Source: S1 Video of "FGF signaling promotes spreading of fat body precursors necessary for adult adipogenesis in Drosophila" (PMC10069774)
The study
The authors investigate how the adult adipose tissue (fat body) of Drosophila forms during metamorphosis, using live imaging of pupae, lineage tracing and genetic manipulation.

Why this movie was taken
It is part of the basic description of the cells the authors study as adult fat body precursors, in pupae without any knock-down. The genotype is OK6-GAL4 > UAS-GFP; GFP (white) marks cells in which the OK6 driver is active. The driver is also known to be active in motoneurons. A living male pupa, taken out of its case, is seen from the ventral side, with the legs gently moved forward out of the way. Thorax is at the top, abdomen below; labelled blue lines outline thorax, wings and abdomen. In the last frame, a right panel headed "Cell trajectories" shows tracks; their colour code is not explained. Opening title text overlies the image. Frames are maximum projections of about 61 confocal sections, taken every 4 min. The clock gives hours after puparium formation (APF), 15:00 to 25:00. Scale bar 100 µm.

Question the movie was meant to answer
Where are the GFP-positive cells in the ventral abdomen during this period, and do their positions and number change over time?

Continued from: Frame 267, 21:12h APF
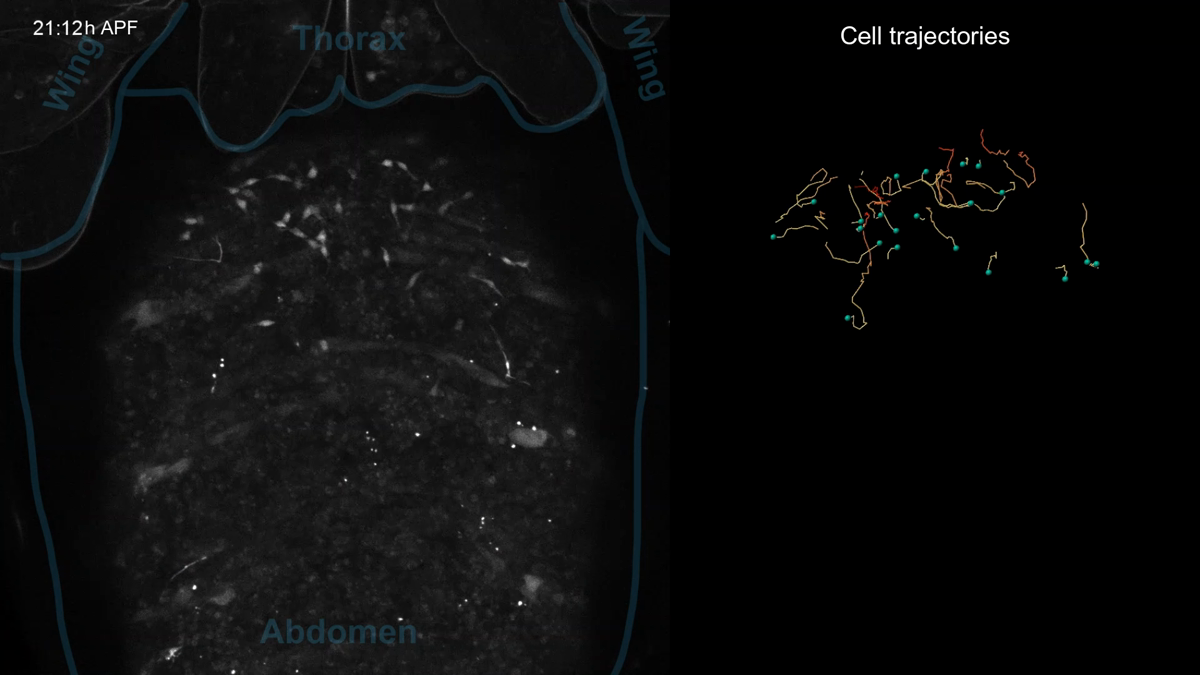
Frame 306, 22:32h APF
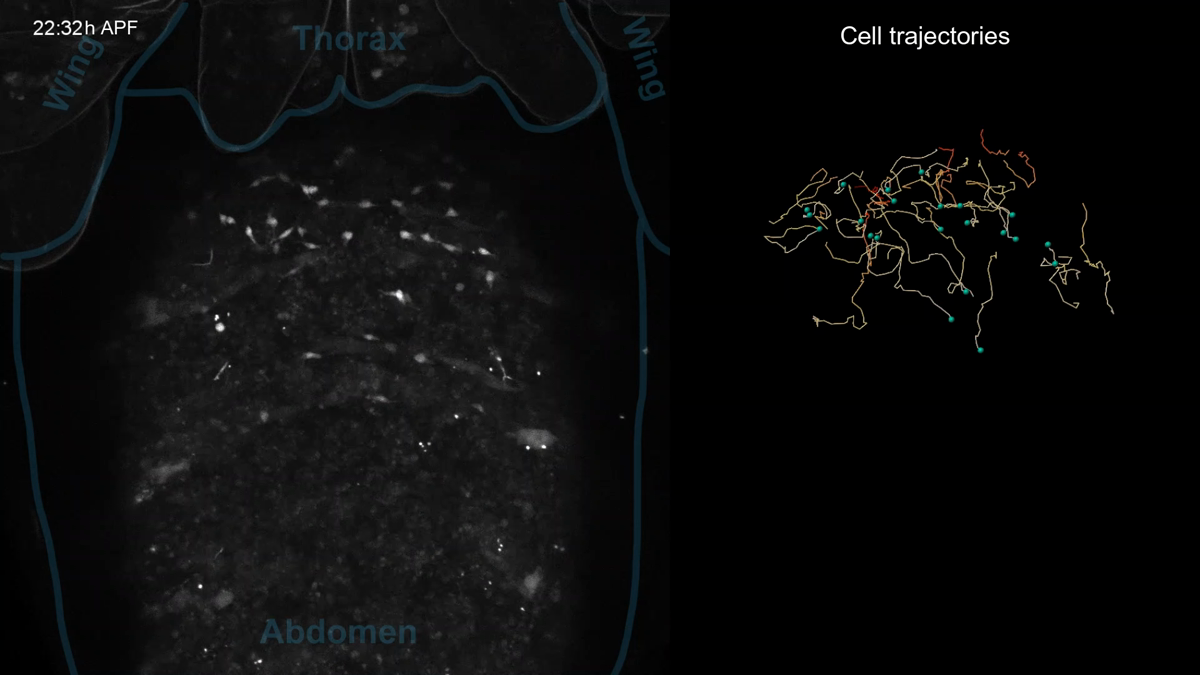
The GFP-positive cells are now dispersing into the middle of the abdomen. One cell near the midline runs backward fairly steadily until it reaches the transverse muscle-like band. Other midline tracks also reach backward, and a few small, faint cells appear at or just beyond this band. The posterior abdomen still has no comparable population. The branched cluster of 21:12 has broken up, and its region now holds arcs of cells spaced across the body, some briefly linked end to end at 22:16. Such temporary contacts could help space the cells, but this is a guess.

Division continues in the anterior population. A cell that is bright and round at 21:48 is two-lobed by about 21:56, and a neighbour farther out on the same flank stays round at 21:52–22:04, splits into two separate round bodies at 22:08, and respreads as an elongated pair. Proliferation therefore helps keep the front populated as cells move back, alongside possible further entry, which is still not seen directly.

Motor nerve remnants shorten further on the flanks, while very bright spots regroup, consistent with blood cells carrying debris.

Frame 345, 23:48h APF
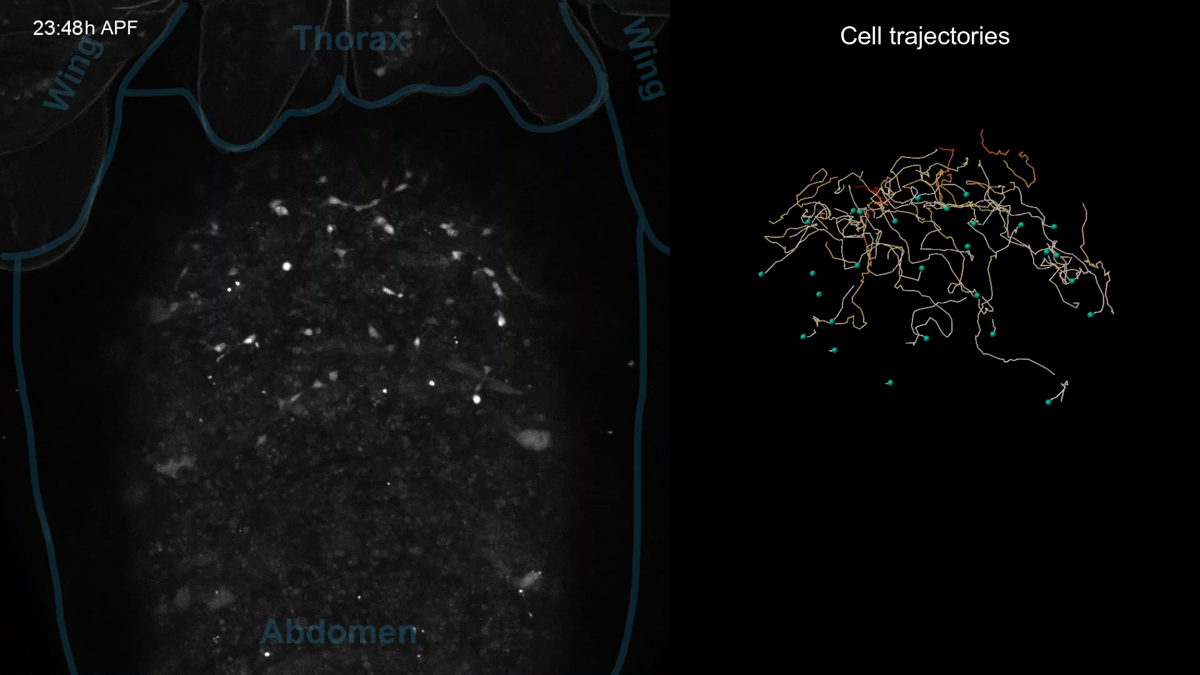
The GFP-positive cells are now settling the middle of the abdomen and dividing there, so proliferation is no longer confined to the front. Three mid-abdominal cells round up almost together, at about 22:44–23:00. One on a flank is a pair at 23:04; one farther back near the midline is two-lobed at 23:00; a third, across the midline, lengthens at 23:00 and resolves into two cells by 23:20. Their products respread and move apart by about 23:40, some joining an elongated chain that may include neighbours. Two more cells are bright and round at 23:48, probably preparing to divide.

The leading midline cell turns at the oblique muscle-like band and moves sideways and backward along it, as if using it as a substrate. It meets a small rounded body on the band at about 23:12, and the two form a branched cluster, so its later identity is uncertain.

Several mid-abdominal cells gain tracks only now, leaving their origin open. The posterior abdomen still lacks a comparable population. The last fine nerve remnants near these cells fade, but a faint one beside the oblique band is still visible at about 23:36.

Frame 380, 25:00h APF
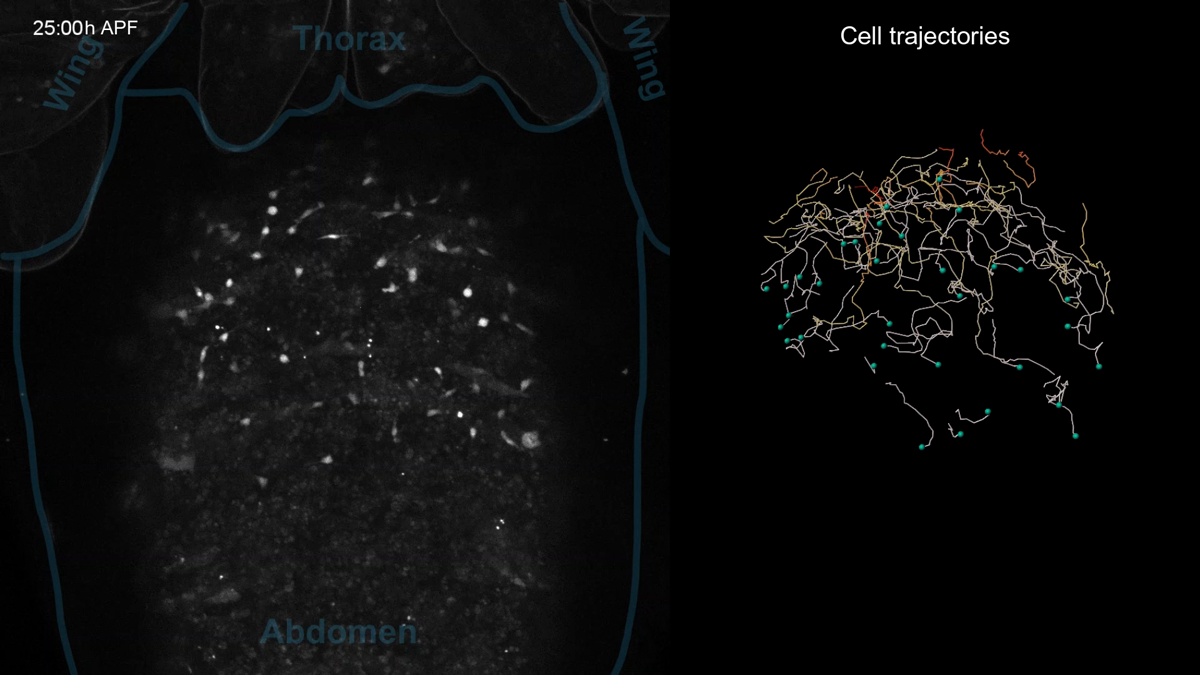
The GFP-positive cells now advance on a broad front, with scattered cells crossing the middle of the abdomen beyond the muscle-like bands. One cell, near the advancing edge at 23:48, runs backward fairly steadily to 25:00, and flank tracks also turn backward. Cells are less crowded at the front than in the middle arcs, and chains linked at 24:12 have mostly separated. Repulsion on contact or a backward cue could spread them, but neither is tested here.

Both cells that were round at 23:48 lengthen or double by 24:00–24:12, supporting the predicted divisions. Another, round at 24:36, is probably a pair by 24:48, and more are round at 25:00, so migration and proliferation run together.

Overall, cells nearly absent from the ventral abdomen at 15 h appear first behind the thorax, multiply and spread backward, while its posterior part remains largely empty. This favours entry from the thorax, though no crossing was seen, and their fat fate needs later lineage evidence.

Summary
In this pupa, small cells with OK6-driven GFP colonise the ventral abdomen from front to back, dividing as they go, while larval structures are cleared. At 15:00, GFP marks mainly segmental motor nerves, faint bands that are probably larval muscle, and small spots. The nerves already thin and break into spots by 16:20, and the last fine remnants near the migrating cells are still faintly visible at about 23:36.

A single faint candidate precursor lies in the anterior abdomen at 15:00, brightens in place and divides at 16:48–16:52. By 17:40, several angular or spindle-shaped cells lie just behind the thorax, and by 19:00 they form a loose band. They extend protrusions, touch, separate and often loop, but drift backward and toward the flanks, the leading cell at about 1 µm/min. Cells repeatedly round up, split and respread, so division adds cells throughout dispersal. They reach the middle of the abdomen by 22:32–23:48 and extend past the muscle-like bands by 25:00. Other work describes larval fat body lasting through the pupa as a fuel store and being replaced by adult fat in the young fly (PMC7186318); these cells probably found the replacement tissue, but their fat fate is not seen here.

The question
Partly answered. The position change is clear: apart from one faint candidate, the cells are undetected in the ventral abdomen at 15:00, lie just behind the thorax at 17:40, form an anterior network at 21:12, and reach the middle by 25:00, with the posterior part still largely empty.

Their number also rises clearly, although no full count is possible because debris and muscle share the label; tracked endpoints increase from 1 at 16:08 to 5 at 19:00, about 20 at 21:12 and just over 30 at 25:00, and tracking may be selective. Division contributes from the start, at 16:48, 18:32, 19:04, 19:32, 20:44, 22:08 and, in mid-abdomen, 23:00–23:20. In the study's later movies of the same genotype, a much denser population occupies the ventral midline region by 30 h, with many mitoses marked at 30–36 h, so the expansion continues.

Their source is not settled. The front-to-back order, and one flank cell that can be followed back to the anterior band, favour entry from the thorax, but no crossing is seen. The first cell was already inside the abdomen, and local driver activation or arrival from deeper tissue remains possible.

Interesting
1. Cells divide while dispersing. Rounding followed by splitting recurs from 16:48 onward, and three mid-abdominal cells split within about 20 minutes near 23:00, so a small founder group could fill a large area. I am confident that divisions occur, less so of their share of the increase. A nuclear or mitotic reporter would count them; blocking mitosis in these cells would test whether spreading needs it.

2. Contacts are brief and cells space out. Clusters at 21:12 become arcs and chains by 22:16 and mostly separate after 24:12. Contact repulsion could spread the cells, but random movement or a backward cue could too. Confidence is low. Comparing headings before and after contacts, and ablating neighbours, would test this.

3. The rear of the population also shifts. At 25:00 the zone just behind the thorax holds few visible cells, unlike at 17:40. Arrival may have slowed as cells moved on, but the background there has fallen to about half while mid-abdomen stays constant, so cells could have left the imaged depth. Confidence is low. Photoconverting thoracic cells at successive times would measure both origin and continuing entry.

